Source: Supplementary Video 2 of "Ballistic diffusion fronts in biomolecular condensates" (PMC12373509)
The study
The authors make micrometre-sized droplets (condensates) from long single-stranded DNA in a cell-free buffer, add short DNA strands, and ask how molecules are transported into such condensates and how this relates to the condensate's physical state. The long core strand, p(A20-m)n, carries repeated 'm' barcodes; the added short strand, m* (the 'invader'), is complementary to them.

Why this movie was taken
To follow the added strand and the condensate's own material together. Green is the added strand (m*-Atto488); magenta is the core DNA, with the dye Atto594 built into its chains. The matching figure legend gives 1 µM m* and 50 mM MgCl2. One condensate is shown in a single merged panel, by confocal microscopy of one plane, refocused before each image. The condensate was mixed with m* before imaging, so 00:00 need not be the moment of contact. The printed clock runs from 00:00 to 25:00 (probably min:s; the unit is not stated). Scale bar 10 µm.

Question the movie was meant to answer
How are the added strand and the condensate's own DNA distributed over time, and does the condensate itself change?

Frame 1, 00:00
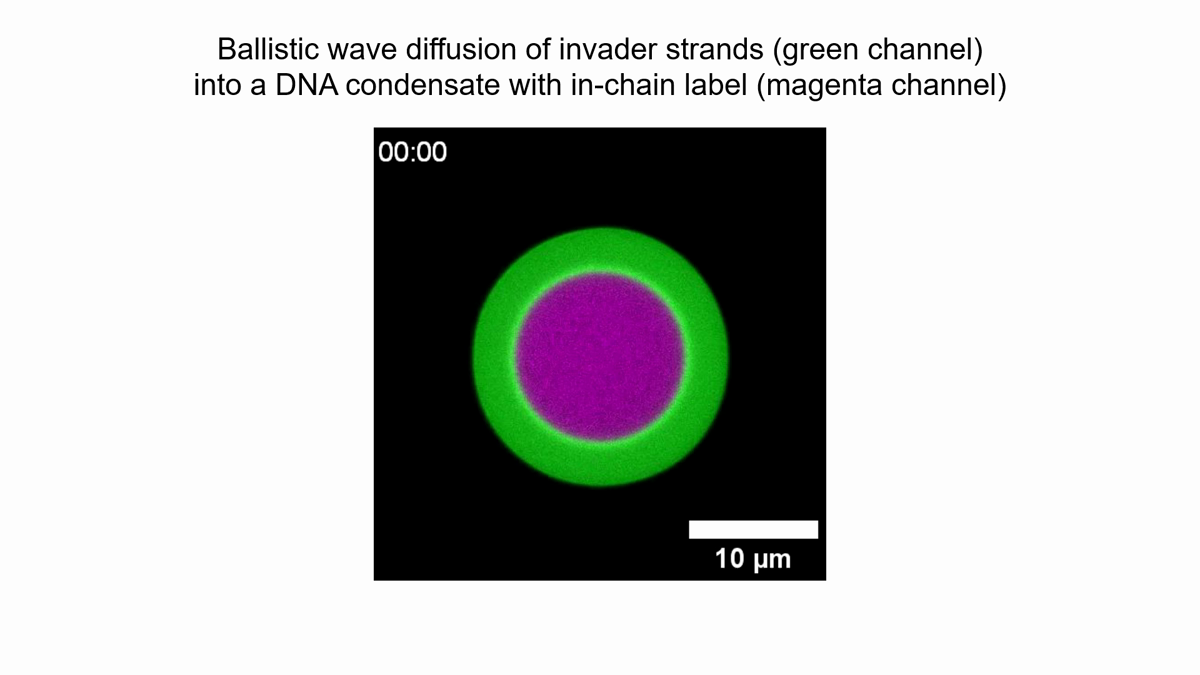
The system is a condensate of long single-stranded DNA, p(A20-m)n, held together in buffer with 50 mM Mg2+, which probably helps by screening the repulsion between the phosphate backbones. In closely related poly(A20-barcode) condensates, raising Mg2+ makes the core less liquid-like and more arrested (PMC12423304), so this one may be closer to a soft solid than a liquid droplet. Each chain repeats the m barcode, so the condensate is a dense store of binding sites. The short invader m* can diffuse in from the buffer and base-pair with these sites, locally turning flexible single strands into stiffer duplex. The experiment asks how m* advances through this material, and whether binding changes the material itself.

Invasion is already well under way. The condensate is about 20 µm across, and m* fills an outer shell roughly 3 µm thick all round, while a core about 13 µm wide shows core DNA but almost no m*. The narrow, concentric boundary suggests that incoming m* is captured at free barcodes before it can spread deeper. Capture alone may not be enough: in another movie of this study, at 15 mM Mg2+, the invader enters as a smooth gradient, so the arrested state of the core probably sharpens the front too. The shell far outshines the buffer, so m* has been concentrated there.

m* is brightest at the boundary, whereas the core-DNA signal is about nine times weaker in the shell than in the core. Probably the invaded DNA has swollen and become diluted, with the front where m* meets still-dense chains, but so large a drop may also need dimming of the built-in dye or a raised display threshold.

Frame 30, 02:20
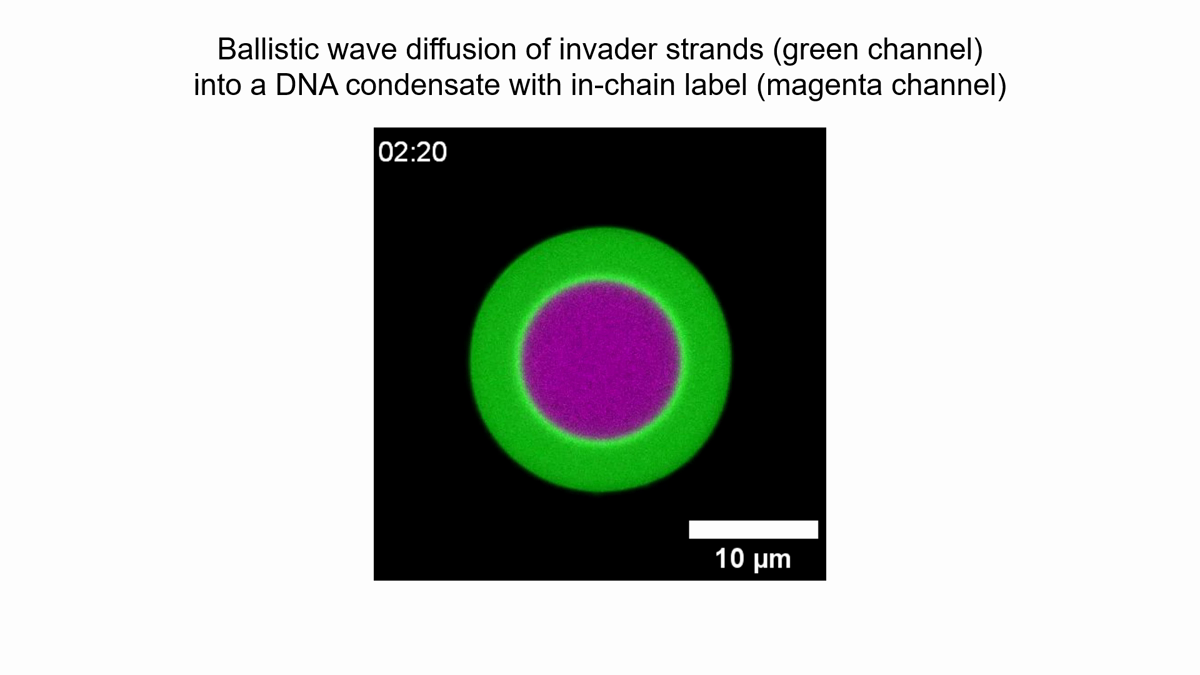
The invader front is moving inward while the condensate swells outward. Over 2 min 20 s the uninvaded core shrinks evenly from about 13.2 to 12.4 µm across, so the front advances roughly 0.4 µm, or nearly 0.2 µm per minute. It stays round and sharp, with its bright m* rim travelling along. This fits capture at free barcodes: m* probably crosses the already occupied shell and binds at the next unfilled layer.

The outer diameter grows slightly, from about 20 to 20.5 µm. Shrinkage of the core therefore isn't compaction of the whole condensate; core material is being converted into shell that takes up more room. If the condensate is a sphere, the converted DNA expands about 2.5-fold, which supports swelling but accounts for only part of the ninefold weaker core-DNA signal in the shell. Stiffer, more highly charged duplex probably packs less tightly and draws in buffer. The remaining core keeps its brightness, so it appears unaltered until the front arrives. The advance looks steady, but this interval is too short to distinguish constant speed from gradual slowing.

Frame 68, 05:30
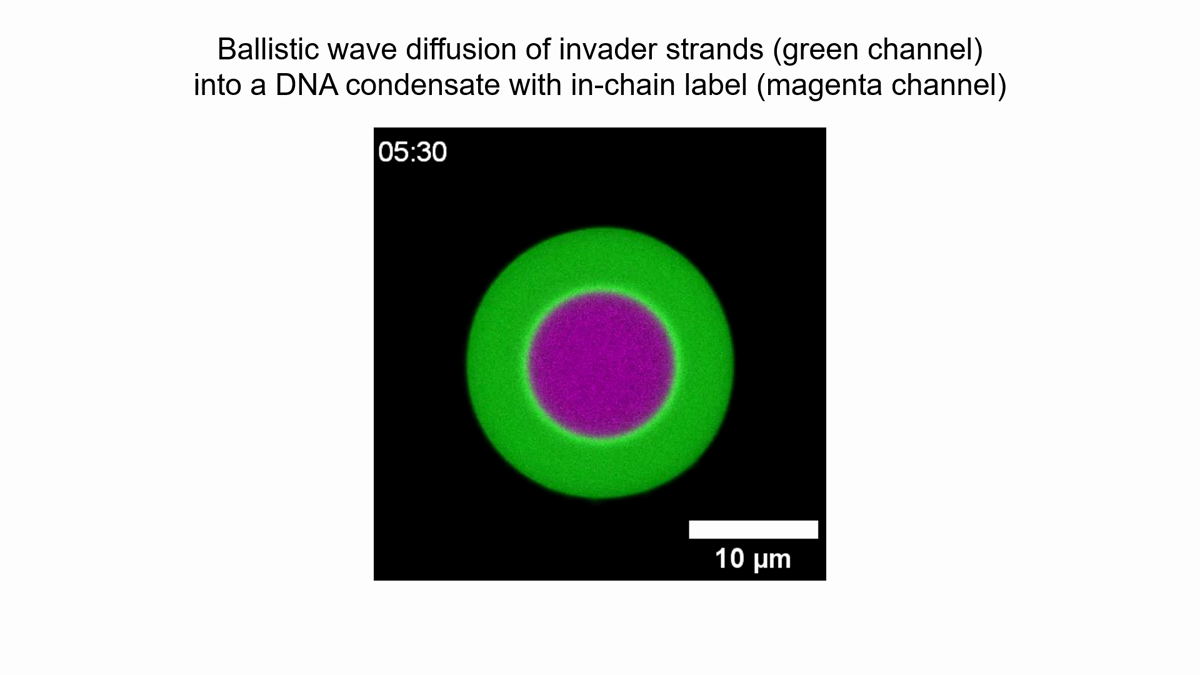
The invader front keeps converting dense core into swollen shell at nearly the same pace. Over 3 min 10 s the uninvaded core shrinks from about 12.4 to 11.5 µm across, a front speed of roughly 0.15 µm per minute, which I can't distinguish from the earlier rate. The shell m* must cross has meanwhile thickened from about 4 to 4.7 µm. If crossing it were the bottleneck, the front should tend to slow, although the shrinking core area partly offsets this. Slow local conversion of core chains at the boundary may therefore set the pace, but the test is still weak.

The condensate widens to about 20.8 µm. If it is a sphere, the core gives up about 200 µm³ while the whole gains about 300 µm³, so converted material expands roughly two- to threefold. m* stays nearly even across the shell, with its bright rim at the front; that rim is probably freshly bound DNA that has not yet fully swollen.

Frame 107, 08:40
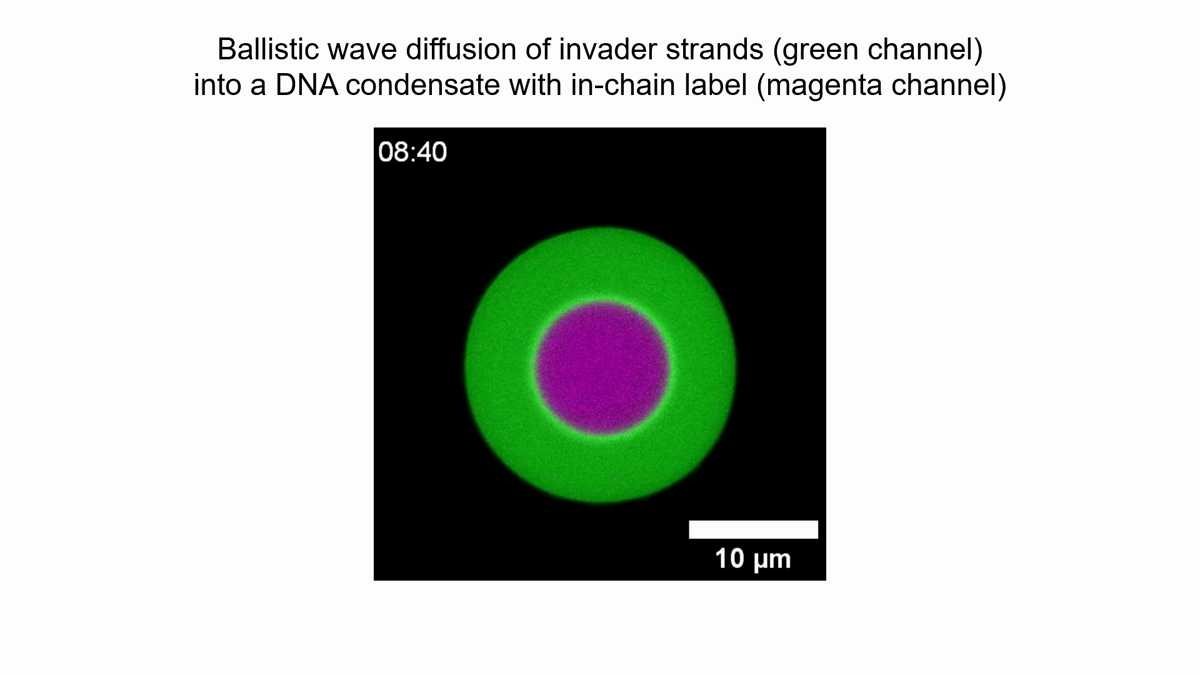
The invader keeps converting core into swollen shell at a steady pace. Over 3 min 10 s the uninvaded core narrows smoothly from about 11.5 to 10.5 µm across, so the front advances at about 0.16 µm per minute, as before. The shell is now about 5.3 µm thick, yet m* remains nearly even across it, with no visible gradient falling toward the front. Most of this signal is probably bound m*, however, so it says little about how easily free m* crosses.

I leaned too far toward boundary-limited conversion earlier: in a sphere, the shrinking core area partly cancels the longer path, so supply by diffusion predicts a slowing of only about a tenth so far. The front has slowed by about half that at most, which does not separate the two. A better test comes later: as the core becomes small, diffusion-limited supply should make the front accelerate, while conversion limited at the boundary should hold its speed.

The condensate widens to about 21.2 µm, so converted DNA now expands just over twofold, slightly less than in the first minutes. The remaining core keeps its core-DNA brightness.

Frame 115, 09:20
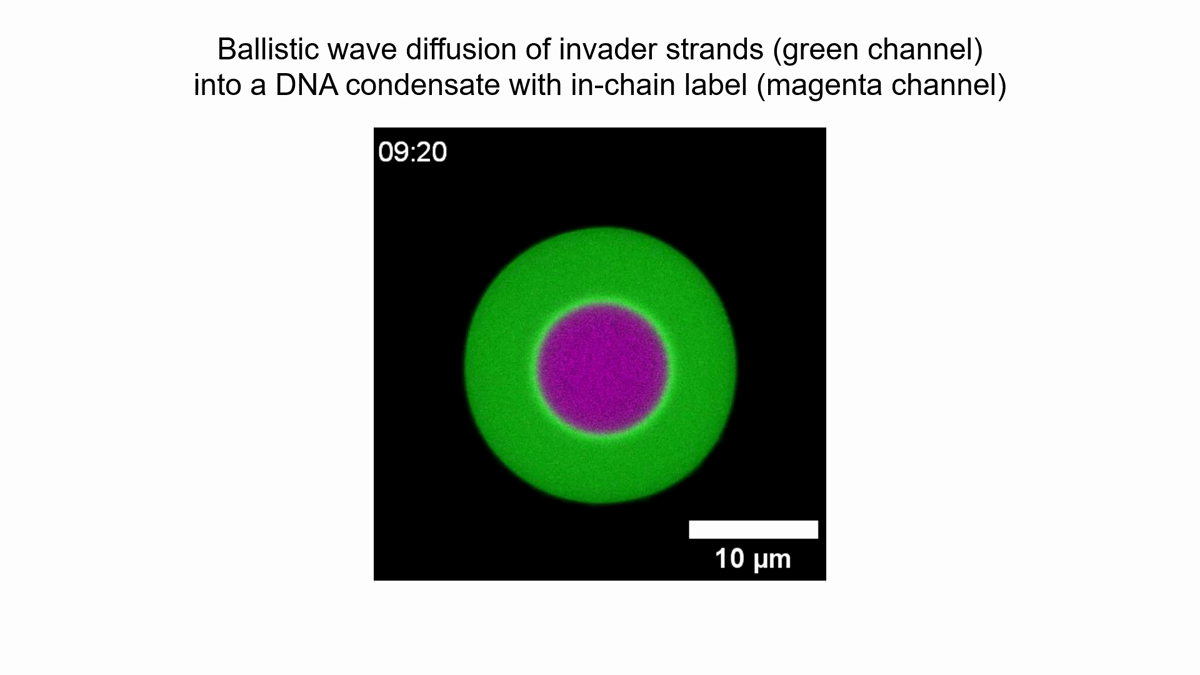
The invader keeps converting core into shell, and this 40 s interval adds only a small step. The uninvaded core narrows evenly from about 10.5 to 10.3 µm across, which fits the earlier front speed of about 0.16 µm per minute but is too small a change to show any acceleration or slowing. The bright m* rim moves in with the front, and m* is still almost absent from the core ahead of it, so barcodes there probably still capture m* faster than it can leak inward.

The condensate's outer diameter does not measurably change. With the two- to threefold expansion estimated earlier, it should grow by only about 0.07 µm, close to what these images can resolve, so this does not count against swelling.

The outer surface is slightly flattened along one flank, a little more than at the start, while the front remains nearly circular. The swelling shell therefore does not round up into a sphere, as a fluid under surface tension would. Related DNA condensates carry a thin, crosslinked A20/T20 duplex skin (PMC12423304), which could hold such a shape; this movie does not show whether one is present, and a single plane cannot tell a viscous shell from a gel-like one.

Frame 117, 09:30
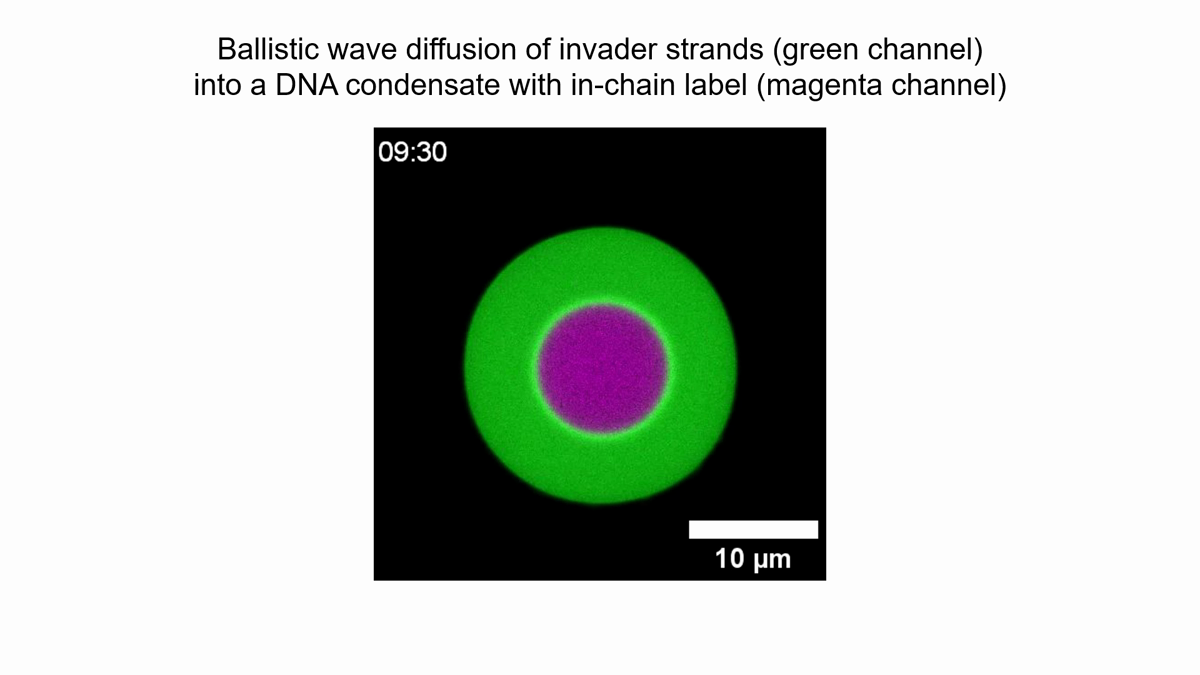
The condensate shows no resolvable change over these 10 s. At the earlier front speed of about 0.16 µm per minute, the invader should advance only about 0.03 µm, narrowing the core by roughly 0.05 µm, which is below what these images resolve. The uninvaded core, still about 10.3 µm across, and the unchanged outer diameter therefore fit continued slow conversion but would equally fit a brief pause. What they rule out is a sudden jump of the front or an abrupt collapse of the remaining core.

The m* signal looks slightly brighter throughout the shell, while the core DNA does not. Such an even rise within seconds is more likely a small refocusing or detection shift than a burst of new binding, since m* arriving from the buffer should add signal mainly where free barcodes remain, at the front.

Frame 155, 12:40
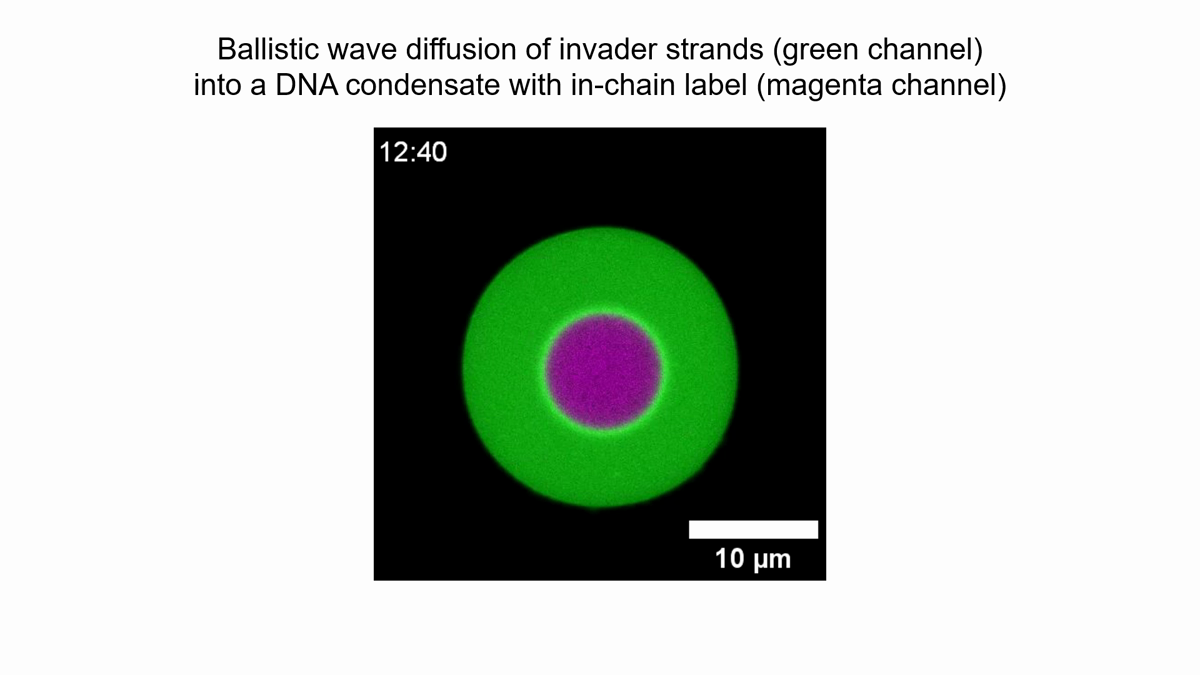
The invader front keeps converting dense core DNA into swollen, m*-rich shell, with no pause or jump, and is starting to quicken. Over 3 min 10 s the uninvaded core narrows steadily from about 10.2 to 9.1 µm across, and the front moves at about 0.18 µm per minute against a steady 0.16 before, although m* now crosses a shell about 6 µm thick.

This weakens boundary-limited conversion at constant speed, but it doesn't fit diffusion-limited supply well either. Around the stage where the core radius is half the condensate's, a diffusion-limited front in a sphere would be near its minimum speed and nearly constant. The core has just passed that stage, so the clearer test comes next: at 4 µm across, diffusion-limited supply predicts a front roughly 1.5 times faster.

The condensate widens from about 21.4 to 21.6 µm, again implying just over twofold expansion of converted DNA. The core keeps nearly all its brightness. The m* signal at its middle is still only about 3% of the shell's, so its barcodes probably remain unoccupied; light from the shell above and below would give a similar faint haze.

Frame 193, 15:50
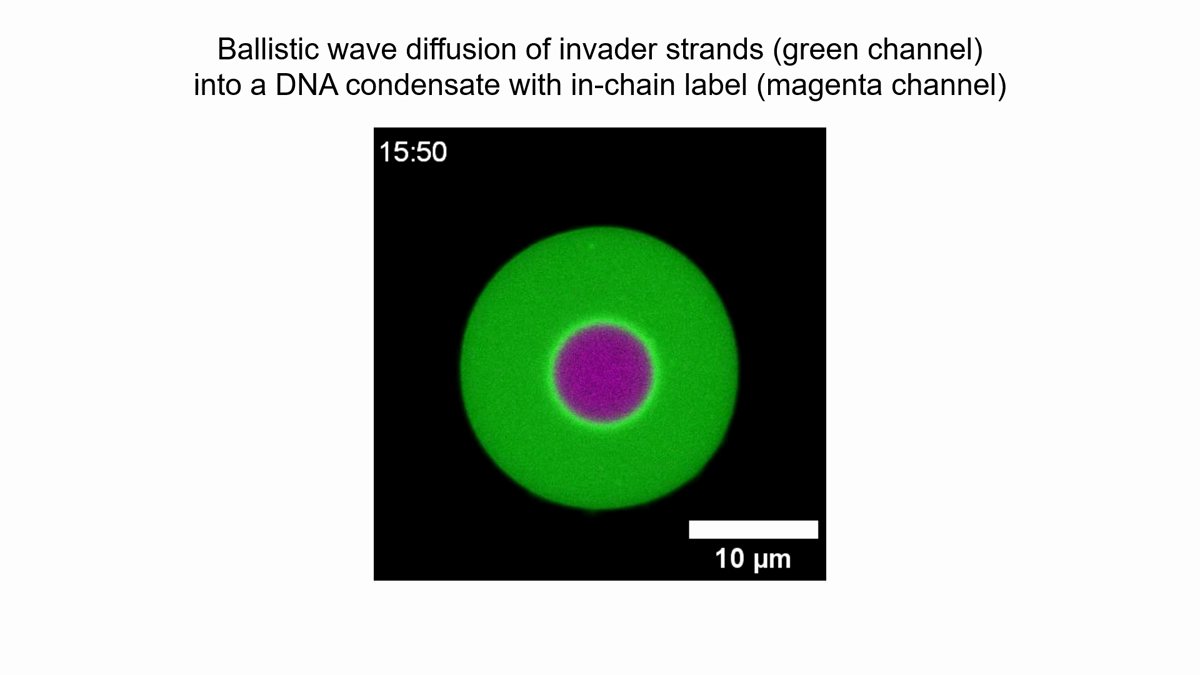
The invader front keeps converting dense core DNA into swollen shell, without pause or jump, and is still gaining speed. Over 3 min 10 s the uninvaded core narrows steadily from about 9.1 to 7.8 µm across, or roughly 0.2 µm per minute, compared with 0.18 in the previous interval and 0.16 before that. Diffusion-limited supply predicts only about 5% acceleration since the core passed half the condensate's radius, and boundary-limited conversion at constant speed predicts none, so neither simple model now fits. m* still accumulates in a narrow rim at the front, with only a faint haze ahead of it.

The condensate widens from about 21.6 to 21.8 µm, implying roughly twofold expansion of converted DNA, somewhat less than the 2.5-fold of the first minutes. Converted DNA deeper in the condensate thus adds less to its outer size, perhaps because the shell around it resists, or because the freshly converted layer has not finished swelling.

A small m*-bright speck in the outer shell barely moves for about two minutes, and the flattened flank does not round up. The invaded DNA is therefore probably gel-like or very viscous, though one speck in one plane is thin evidence.

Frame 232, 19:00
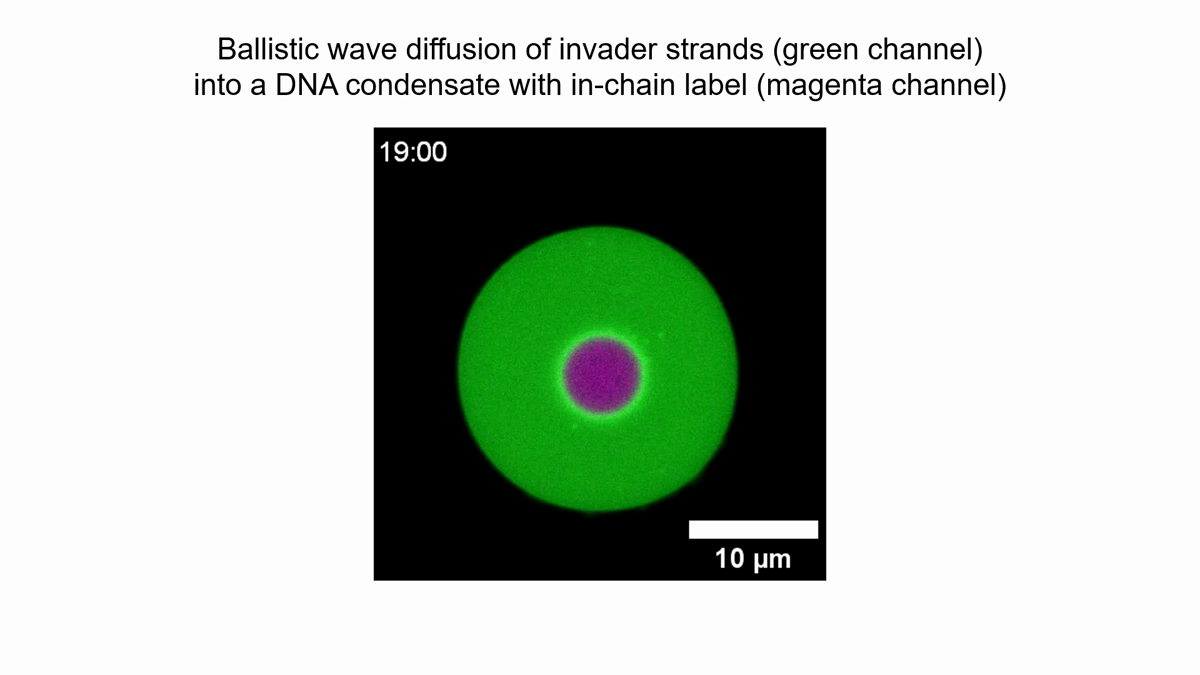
The invader front speeds up further as it closes on the centre. Over 3 min 10 s the uninvaded core narrows continuously from about 7.8 to 6.2 µm across, roughly 0.26 µm per minute against 0.2 in the previous interval and 0.16 early on. Constant-speed conversion at the boundary does not predict this, and diffusion-limited supply predicts only about 10% acceleration over the previous interval, less than seen. If the core lay well above or below the imaged plane's centre, its cross-section would shrink faster than the core itself. But the front should then look increasingly smeared, and it stays about as sharp as before. Other condensates in this study also show a late speed-up, so it is probably real.

The core is no longer quite unchanged. Its core-DNA signal is about a tenth below the starting level, and m* signal at its middle has reached about a tenth of the shell's. Light from shell above and below a small core could cause both, as could a little m* leaking ahead.

Two m*-bright specks emerge beside the front and stay behind in the shell. The clearer one drifts outward by perhaps half a micrometre or more while the front recedes inward. That direction fits newly invaded DNA swelling and pushing older shell outward. The condensate's outer diameter grows only slightly, to about 22 µm, as expected from the smaller volume converted.

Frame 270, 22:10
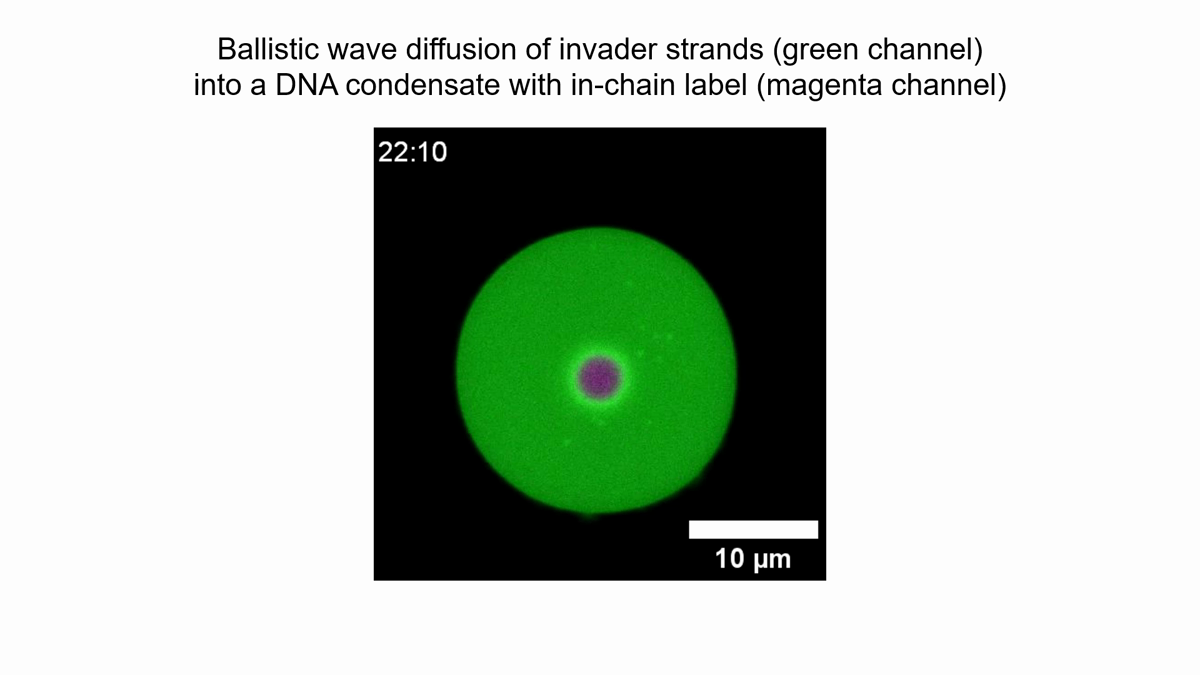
The invader front accelerates strongly toward the centre. Over 3 min 10 s the uninvaded core narrows continuously from about 6.2 to 3.5 µm across, averaging 0.4 µm per minute and gaining speed along the way. That is more than twice the pace around 12:40, so boundary-limited conversion at constant speed does not describe it. Diffusion-limited supply predicts only about 1.4 times, so neither simple model fits alone. An off-centre cut could exaggerate the acceleration, but the front's inner edge has stayed sharp, which speaks against it. The core-DNA signal in the core falls to about three quarters of its starting level while m* signal there climbs to nearly a third of the shell's. In so small a core this may be overlap with the bright rim above and below, though true leakage of m* could look similar.

Several more m*-bright specks appear near the front. The clearer ones also carry extra core-DNA signal, so they are probably small clumps of DNA that swelled poorly and not m* alone. Two followed throughout, on different sides, drift outward by about 1 µm. The outer radius grows by less than 0.05 µm, and carrying the specks along in a shell of fixed volume would move them only about 0.1 µm. Swelling near the core therefore probably compresses the shell outside it, unless the specks also move through the plane.

